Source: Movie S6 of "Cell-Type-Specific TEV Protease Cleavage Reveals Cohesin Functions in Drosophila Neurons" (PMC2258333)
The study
The authors built Drosophila in which Rad21, a subunit of the cohesin ring that holds sister chromatids together, carries cleavage sites for TEV protease. Expressing TEV in chosen cells cuts Rad21 and opens the ring. They ask whether cohesin does anything in cells that no longer divide, including neurons.

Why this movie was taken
It is part of the larval behaviour tests. One late third-instar larva is filmed on nonnutritive agar. Its only Rad21 is the TEV-cleavable form, and Cha-Gal4 drives TEV in cholinergic neurons (Cha-Gal4/+; Rad21ex15, Rad21TEV/Rad21ex3, UAS-TEV). A companion movie (S5) shows a control whose Rad21 lacks TEV sites. Single panel, greyscale, no fluorescent marker; the close-up locomotion movies were taken with a digital camera on a dissection microscope. No clock or scale bar is visible in the supplied frames; the frame interval is not stated, and many frames are repeats. The bright object at the right edge is not identified by the paper.

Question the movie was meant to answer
How does a larva move over an open surface when Rad21 has been cleaved in its cholinergic neurons?

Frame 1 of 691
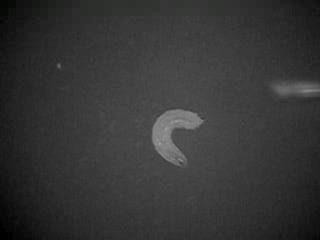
A larva crawls by passing waves of segmental muscle contraction along its body wall, normally from tail to head, and it steers by contracting one side more than the other to swing the head. Glutamatergic motor neurons drive these muscles. In Drosophila, acetylcholine is the transmitter of most sensory neurons and many central interneurons, so Cha-Gal4 directs TEV mainly to the cells that report body position and touch and help excite the motor circuits, leaving muscle and motor neurons largely untargeted. The experiment asks whether opening cohesin rings in those neurons disturbs the coordination of crawling. Since many of them no longer divide, a defect would be hard to blame on failed chromosome segregation, though this movie alone cannot show the molecular cause.

At the start the larva is bent into a deep C, with the muscles along its concave flank presumably shortened and the opposite flank stretched. The dark mark at the narrower end is probably the mouth hooks, and the small projections at the other end probably the posterior spiracles, so the head is curled back toward the tail. Wild-type larvae also bend sharply when turning, so one posture cannot tell a normal turn from an abnormal, sustained bend; what matters is whether it straightens and launches a forward wave.

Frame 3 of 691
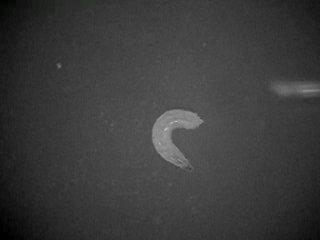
The larva extends its head while the rest of its body holds the bend. The front segments grow longer and narrower, and the presumed mouth hooks move outward along the line the head already faced, while the tail and the curved trunk stay in place. This is probably hydrostatic: the longitudinal muscles of the front segments relax, and transverse muscle contraction or haemolymph pressure from behind pushes the soft head out.

The motor neurons and muscles of the head segments can therefore still act, so the larva is not paralysed. In normal forward crawling the tail is drawn up as a contraction wave begins and the head is planted further on. Here the tail does not advance and no wave is visible along the trunk, so this is a local reach or probe, or just part of a stride. The extension barely opens the C, leaving the bend unresolved.

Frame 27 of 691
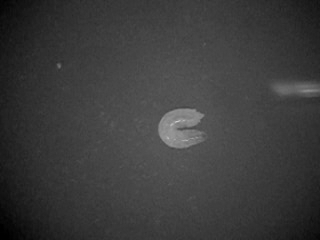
The larva tightens its turn instead of leaving it. It first pulls its front segments in, so the head becomes short and blunt, then curls them sharply into the concave flank and pushes them out again beside the tail. The bend becomes a hairpin, with head and tail pointing nearly the same way. The dark mark withdraws and reappears at the tip during this sequence, which strengthens its reading as mouth hooks.

Motor neurons probably shorten the front muscles on both sides, then drive the inner flank harder, before those muscles relax and internal pressure extends the head. Retraction, bending and extension thus remain available and ordered. The tail stays almost in place and no complete tail-to-head wave is evident, so the larva redirects its head with little net travel. Wild-type larvae also sweep their heads, but this second bend toward the same side hints at a turning bias, perhaps from altered sensory or interneuron input; one sweep cannot establish it.

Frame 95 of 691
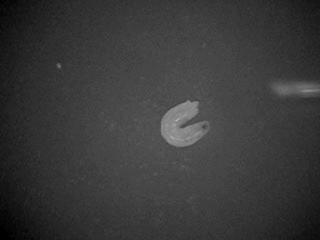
The larva repeats the same retract, curl and extend cycle toward the same side, and this time its whole body pivots. The front segments shorten and tuck the head against the concave flank, stay curled there for most of the interval, then lengthen again beside the tail with the mouth hooks clear at the tip. Meanwhile the tail swings sideways, and head and tail both end up rotated in the direction of the bend. Probably the head pushes or grips against the agar, or against the larva's own flank, and turns the trunk as a unit.

The tail is not drawn up behind the body and no tail-to-head wave is evident, so this effort yields rotation with little travel. A third same-sided bend strengthens the case for a turning bias. Cholinergic sensory or interneuron input that normally ends a turn and favours forward waves may be weakened, but injury or one-sided muscle weakness could look similar.

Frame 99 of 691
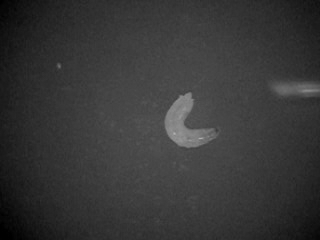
The larva now relaxes its turn and opens the hairpin into a wide C, the clearest unbending so far. The head leads: its front segments lengthen and narrow, and the mouth hooks push outward. The trunk then opens, with head and tail swinging apart. Muscles of the concave flank probably relax while those of the convex flank shorten. Small ridges appear along the convex edge at the bend and lie nearer the head by the end, which fits contraction of that flank, perhaps moving forward, although passive cuticle folding could look the same.

The larva can therefore release a bend, which argues against a fixed contracture and against complete loss of muscle force on the outer side. The trunk shifts only slightly, and the tail swings away from the head rather than being drawn up behind it, so this is mainly unbending rather than a completed forward stride. The body stays curved toward the same side, leaving the turning bias plausible.

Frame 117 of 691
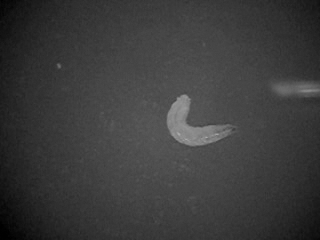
The larva now turns the opening bend into a small forward reach, and the first hint of a coordinated stride appears. Its front segments twice shorten to a blunt end, with the mouth hooks drawn inward, then lengthen with the hooks at the tip. The first extension carries the head well forward and the second adds a little more, while the bend opens toward an L. The front muscles probably shorten and relax in alternation, so motor output here remains rhythmic.

During the second extension the tail end also becomes blunter and is drawn slightly toward the trunk. In wild-type larvae, tail and head advance almost together early in a forward stride, so this may be a weak version of that step, although tilting of the tail could look similar. The trunk barely shifts and no clear wave crosses it. Because the head now reaches away from the tail, the turning bias is not absolute; reduced cholinergic drive could weaken propulsion, but this animal alone cannot show that.

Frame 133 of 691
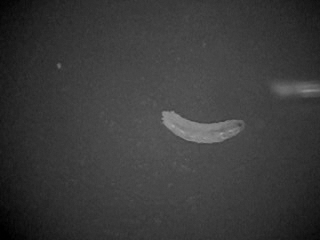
The larva nearly straightens by swinging its rear half outward, then begins bending its head again toward the same side. The head end stays almost in place while the tail rounds up, hiding its projections, then lengthens and spreads them again further from the head. The L opens into a shallow arc. Muscles of the concave flank probably relax as the outer flank and internal pressure unbend the trunk, with the tail briefly losing its grip.

The tail moves away from the head, so this is a change of posture with little forward travel. That weakens my earlier reading of the tail's small retraction as a stride; it may have been the start of this swing.

With the tail settled, the front segments shorten and broaden, the mouth hooks sit back from the tip, and the head tilts into the concave side. The larva can almost straighten, yet no forward wave visibly follows. That fits poor selection of forward crawling, though wild-type larvae also pause and re-bend.

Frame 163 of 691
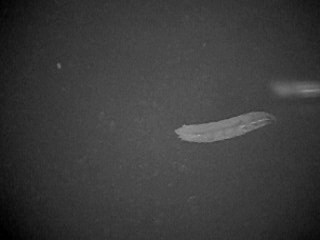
The larva now completes its first convincing forward step. The front segments lengthen and hold the head further on, with the mouth hooks at the tip. The tail then rounds up, comes off its old position and is set down nearer the head and in line with the trunk. With the tail settled, the head extends again. Both ends gain ground, so this is travel as well as unbending.

The hooks probably anchor the front while posterior muscles shorten, then the tail grips as the front muscles relax and internal pressure extends the head. A tail-to-head wave could link these phases, but I cannot follow one across the trunk.

This corrects my last note: a forward step did follow the near-straightening. The head tip finally bends toward the previously convex side, so the turning bias is not fixed. Basic propulsion survives; any defect probably lies in how readily or regularly steps are launched.

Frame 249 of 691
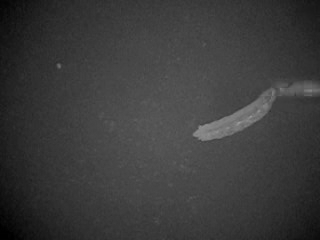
The larva takes a second forward step, this time steered by a head sweep. It extends its front segments with the mouth hooks at the tip, then swings them sharply toward the originally favoured side while the tail holds its place. Next the tail advances by roughly a sixth of a body length as the head straightens along the new heading and extends. One-sided contraction at the front probably sets direction, and a tail-to-head wave then moves the trunk, though the wave itself is not resolved.

The head extends over the bright streak without being stopped. The front segments then shorten, and a short dark groove is left in line with the body where the mouth hooks had reached. The hooks probably gripped the agar and raked it as the front muscles pulled back, while the tail stayed put, so the pull did not draw the trunk forward. A similar streak lies in nearly the same place in the control movie, so it is probably a lamp reflection or part of the set-up rather than an obstacle.

The opposite bend I noted last was brief, so a side preference remains possible. Still, sweep, turn and step can be linked here, which argues against total loss of coordination.

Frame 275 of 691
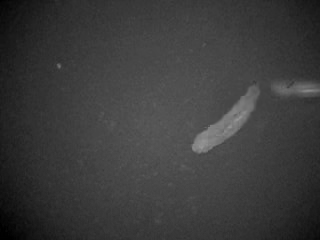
The larva leaves the spot its mouth hooks had raked and turns its head away. Its front segments bend toward the side to which the body was already curved, lengthen, then shorten to a blunt end and extend again with the mouth hooks clear at the tip. The tail holds its place during this bend, so it probably still grips while one-sided front contraction redirects the head.

The trunk then straightens along the new heading as the tail swings toward the convex side, rounds up and hides its projections. The tail gains little ground toward the head, so this is realignment. The rounding could begin a step, but at the earlier near-straightening it accompanied only a swing.

In wild-type larvae, touching the head triggers withdrawal and turning through cholinergic sensory neurons. Here the bright streak is probably not a solid obstacle, so this turn cannot be scored as a touch response. A spontaneous sweep, or a reaction to a failed pull by the hooks, fits as well.

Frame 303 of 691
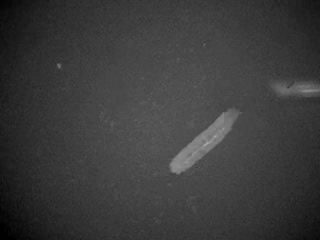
The larva reverses, tail first, in what is probably backward crawling. Both ends retreat by roughly a third of a body length, so this is real travel. The tail gives ground first; the front segments then draw back and bend briefly toward the usual side. The head straightens, pushes its mouth hooks out and holds them nearly still, probably as an anchor, before tail and head move back together and the hooks withdraw again.

In wild-type larvae, backward steps use head-to-tail contraction waves, often after head touch, and the descending neurons that command reversal are themselves cholinergic [PMC7605633]. No wave is resolved here, but the circuit can evidently still reverse its direction. My previous reading of the tail's movement as realignment now looks incomplete: it probably began this retreat. Because no solid obstacle is evident, the trigger is unknown; an unseen stimulus or poorly controlled switching between forward and backward programmes could produce the same reversal.

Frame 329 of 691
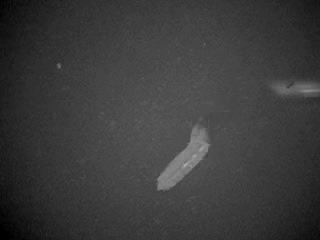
The larva keeps backing up, with a second backward cycle followed by a head sweep. The front segments first bend briefly, then straighten and lengthen with the mouth hooks out. The head tip stays almost fixed while the tail shifts rearward and the body stretches. Only then do the front segments shorten and give up their ground, so the tail ends roughly a quarter of a body length further back. This repeat supports the hooks acting as an anchor during reversal. The order fits a cycle in which the tail extends and grips before the front contracts, though no head-to-tail wave can be followed.

The head then bends sharply toward the usual side while the tail barely moves, probably because the flank muscles on that side contract.

Nothing visible touches the head during this cycle, so the retreat seems to be sustained from within. Wild-type larvae may also back up and turn after head touch; a lasting bias toward reversal would look similar. Resumption of forward crawling would argue against such a bias.

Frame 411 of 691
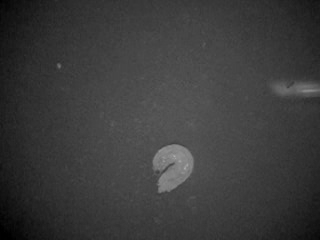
The larva stops backing up and carries its head sweep on into a hairpin, with no step following. The front segments curl quickly until the head lies against the concave flank, pointing back toward the tail. The bend spreads from the front segments into the mid-trunk while the tail stays almost in place, probably gripping, so longitudinal muscles along that flank are probably being recruited further back.

The larva then holds the curl almost unchanged for about half the interval. At the end a gap opens between head and flank, and the mouth hooks show at the tip beside the tail, so the front muscles are probably starting to relax.

The end of the retreat weakens the idea of a lasting reversal bias, but forward crawling has not resumed either. Wild-type larvae can also turn sharply after head touch, but no touch is evident here. The held hairpin resembles those at the start of the movie, so it fits a recurring failure to turn a bend into a forward step, perhaps because sensory or interneuron drive is weakened.

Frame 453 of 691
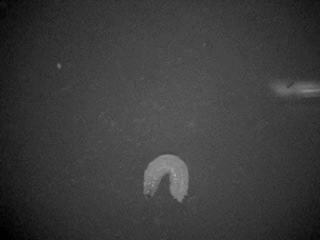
The larva unlocks its hairpin, re-curls, and opens it again, working through the extend, open, retract and curl cycle without making a clear forward step. The front segments first lengthen along the concave flank until the mouth hooks lie beside the tail, so the relaxation suspected in my last note was real. The head then lifts away and shortens to a blunt end as the tail swings outward. With the tail settled, the head curls back toward the same side and lengthens again, before head and tail spread into a wide U.

Inner-flank muscles probably relax and are then re-excited, while internal pressure re-extends the head. Each outward swing carries the tail away from the head, so this is unbending and pivoting; the bend shifts only slightly toward the ends.

The front motor rhythm therefore keeps running while its link to propulsion often fails. Recurrence with no visible stimulus nearby favours a persistent same-side bias, perhaps from weakened sensory or interneuron drive, though unilateral injury remains possible.

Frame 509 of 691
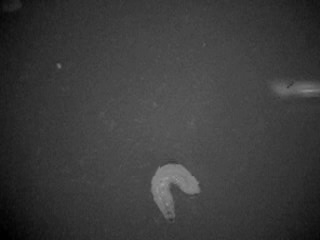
The larva closes its turn into a loop, holds it, then releases it with what may be a weak forward step. The front segments shorten and curl quickly until the head meets the concave flank near the tail. The loop then stays shut for about a third of the interval, with the tail fixed and the head only creeping along the flank. One-sided muscle drive is probably sustained here, rather than ending as a brief head sweep would.

The release is fast. The front segments lengthen with the mouth hooks at the tip, while the tail leaves its place, swings outward and is drawn up, so the rear half looks shorter and the bend shifts toward the head end. No contraction wave can be followed, because the coarsely coded frames break up the body edge just then.

Unlike the last opening, this one brings a little trunk movement, so propulsion may still be engaged, late and weakly. Yet another same-sided curl strengthens the turning bias, without separating altered cholinergic input from one-sided injury.

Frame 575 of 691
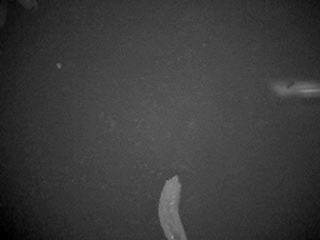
The larva now turns the opened loop into forward travel. Its head leads, reaching beyond its old position until it leaves the field. The tail swings outward and falls in behind the trunk, which relaxes to a shallow curve still concave toward the usual side. Inner-flank muscles probably relax while internal pressure extends the front.

The tail then holds its place for a little over half the interval, its small projections spread and probably gripping, although many of those frames are repeats. Late on, the rear narrows and the tail moves up along the body axis by about an eighth of a body length. Because the body is already nearly in line, this is a step, unlike the earlier swings. A tail-to-head wave probably begins here, but none can be followed and the head's share is now hidden.

The weak step suspected in my last note thus leads into real propulsion. Any defect still looks like delayed or irregular launching of strides, possibly from reduced cholinergic drive, rather than lost crawling ability.

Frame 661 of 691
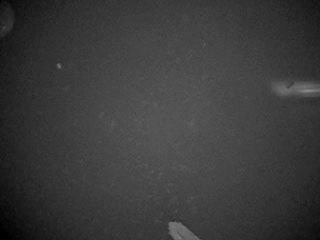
The larva pauses again, then crawls on in its most sustained forward run so far. After a last small tail shift, the tail barely moves along the agar for almost half the interval, its small projections spread and probably gripping, while the rear trunk straightens slightly and then curves toward the usual side. The hidden head has probably already turned, setting a new heading. The tail then makes two separate advances of nearly equal size, each about a fifth of a body length, with a short hold between them. In the first it rounds up, hides its projections and is set down swung into line with the trunk, so turning and propulsion are now coupled.

Posterior segments probably contract once for each advance as a tail-to-head wave begins, so at least two strides are launched, though with the front out of view no wave can be followed. The control larva's tail moves about a quarter of a body length per stride, so these steps are close to normal size.

A second larva also reaches into the far edge of the field and curls its head sharply toward the opposite side, but it never comes near this one and its genotype is not stated. The pause before the run fits irregular launching of strides, although wild-type larvae also pause, and it cannot be pinned on cohesin cleavage.

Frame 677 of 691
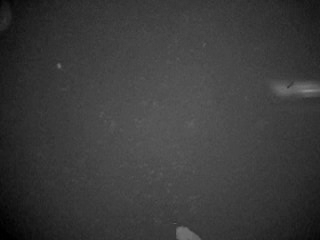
The larva pauses once more, then appears to begin another forward step. The tail stays in place for most of the interval with its small projections spread, so it is probably still gripping the agar. Late and quickly, it rounds up, its projections disappear from view, and its tip moves less than half a body width along the body axis toward the head. Posterior muscles are probably shortening and lifting the tail as a tail-to-head wave starts.

Similar rounding earlier accompanied a sideways swing, but here the tail moves mainly in line with the visible rear, which favours a step. With the rest of the body hidden, I cannot tell whether the wave spreads or the head advances.

The hold-then-release pattern recurs soon after the longer run, so the circuit keeps relaunching the tail phase, though perhaps irregularly. Wild-type larvae also hold the tail still between strides, so this hold alone does not demonstrate a defect.

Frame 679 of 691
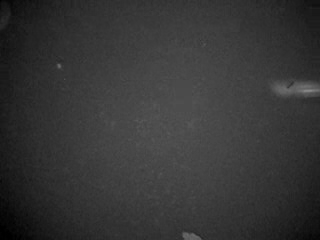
The larva carries through the step that its tail had just begun. The rounded tail moves on toward the hidden head by roughly another third of a body width, leaving only its tip in view. This takes just two frames, after a hold that filled most of the previous interval, so release is fast once it starts. Posterior muscles are probably still shortening and pulling the tail up behind the trunk.

Continued movement along the body axis strengthens the reading of a forward step over a brief lift or tilt of the tail, although a sideways swing of the hidden trunk could contribute. The tip's outline is now uneven, perhaps because the small projections are being set down again, but too little remains visible to be sure.

The tail phase of crawling thus still completes quickly once launched, which fits irregular initiation better than weak propulsion. Whether the wave reaches the head cannot be seen.

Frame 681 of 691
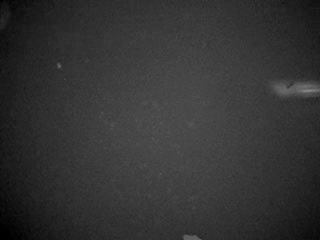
The larva's tail gains only a little more ground, slipping toward the hidden head by perhaps an eighth of a body width, so that just a sliver of its tip remains in view. This is clearly less than over the previous two frames, so the fast part of the tail's release is probably ending. Posterior muscles may be near full shortening, with the contraction passing to segments further forward, but neither that handover nor renewed grip by the tail can be seen.

The tip does not slide back, which mildly supports a forward step over a brief lift of the tail, although a small tilt could look the same at the edge of view. The slowing adds nothing about a defect, since the tail also stops between strides in wild-type larvae.

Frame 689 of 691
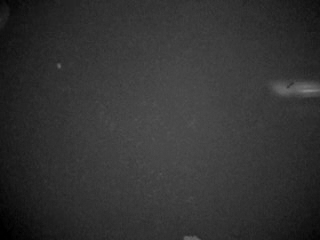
The larva's tail has essentially stopped, and the sliver still in view stays where the last advance left it, with any further shift no larger than the uncertainty at the edge of view. The tail neither slides back nor lengthens rearward, which favours a completed tail phase over a passing lift or the start of another reversal. It has probably regripped the agar while contraction moves through segments further forward, but those segments are hidden. Because some frames are repeats, the length of this hold cannot be judged.

A tail resting between advances is also normal in wild-type larvae, so this hold adds no evidence of a defect. Across the movie, the larva retains bending, reversal and forward propulsion, but repeatedly curls toward one side and launches strides irregularly. That fits disturbed cholinergic control of movement choice better than paralysis, although linking it to cohesin cleavage needs the control and more animals.

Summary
Segmental motor neurons drive the body-wall muscles of a crawling larva. Cholinergic sensory neurons and interneurons, the cells targeted here, supply body-position and touch feedback and help select movements. In frames 1–99 this larva repeatedly shortened, curled and re-extended its head toward one side, producing rotation more than travel. It opened the bend through frames 117–133 and completed its first convincing forward step by frame 163. A head sweep then led into another step, and around frame 241 its mouth hooks raked a groove as the head drew back. It turned aside by frame 275 and backed up through frames 303–329, probably using its mouth hooks as an anchor. Hairpins and loops returned through frames 411–509, before forward travel resumed by frame 575. By frame 661 its tail had made two more advances of about a fifth of a body length each, and it had almost left view at frame 689. Contraction waves are inferred from the order of head and tail movements, because none could be followed across the trunk.

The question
This larva moves by frequent, tight turning, with irregular forward steps and one retreat. The control movie looks very different: that larva crosses the field almost straight, with a stride about every 18 frames and head bends below about 25 degrees. Its end-to-end span never falls below 0.8 of its longest, whereas this larva is folded below 0.7 in about 60% of frames with its body in view. Centroid displacement is 0.99 of path length in the control but only 0.32 here. Yet forward steps can approach normal size (about a fifth of a body length, against a quarter in the control), so paralysis is excluded. Poor choice or launching of forward strides fits better. Speed and pause length cannot be compared, since the movie has many repeated frames and no time scale. With one larva of each kind, it also cannot prove that cohesin cleavage is the cause.

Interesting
First, the larva's major bends favour one side (frames 1, 27, 95, 117, 411, 509). Uneven cholinergic function or a one-sided injury could explain this. I am confident of the bias here, but not of its cause. A second larva at the far edge curls sharply toward the opposite side (frames 611–623), so any preference may differ between animals; its genotype is not stated. Tracking many mutants and controls, then imaging muscle calcium on both sides, would help.

Second, its head extends and retracts rhythmically while the trunk makes little progress (frames 27–117, 411–453). Head-movement and propulsion circuits may be poorly coupled. My confidence is moderate, since normal larvae also probe. Motor-neuron calcium imaging across segments could test this, with TEV induced after neurons mature to separate developmental from later roles.

Third, it retreats (frames 275–329) without an evident obstacle. A similar bright streak appears in the control, and here the head passes over it and leaves a lasting groove, so it is probably a reflection or part of the set-up. The retreat shows that reversal survives but does not test touch. Spontaneous switching or an unseen stimulus could explain it; my confidence in either is low. Calibrated head touches in mutants and controls would test touch-evoked reversal, which depends on class III sensory neurons and cholinergic descending neurons [PMC7605633].

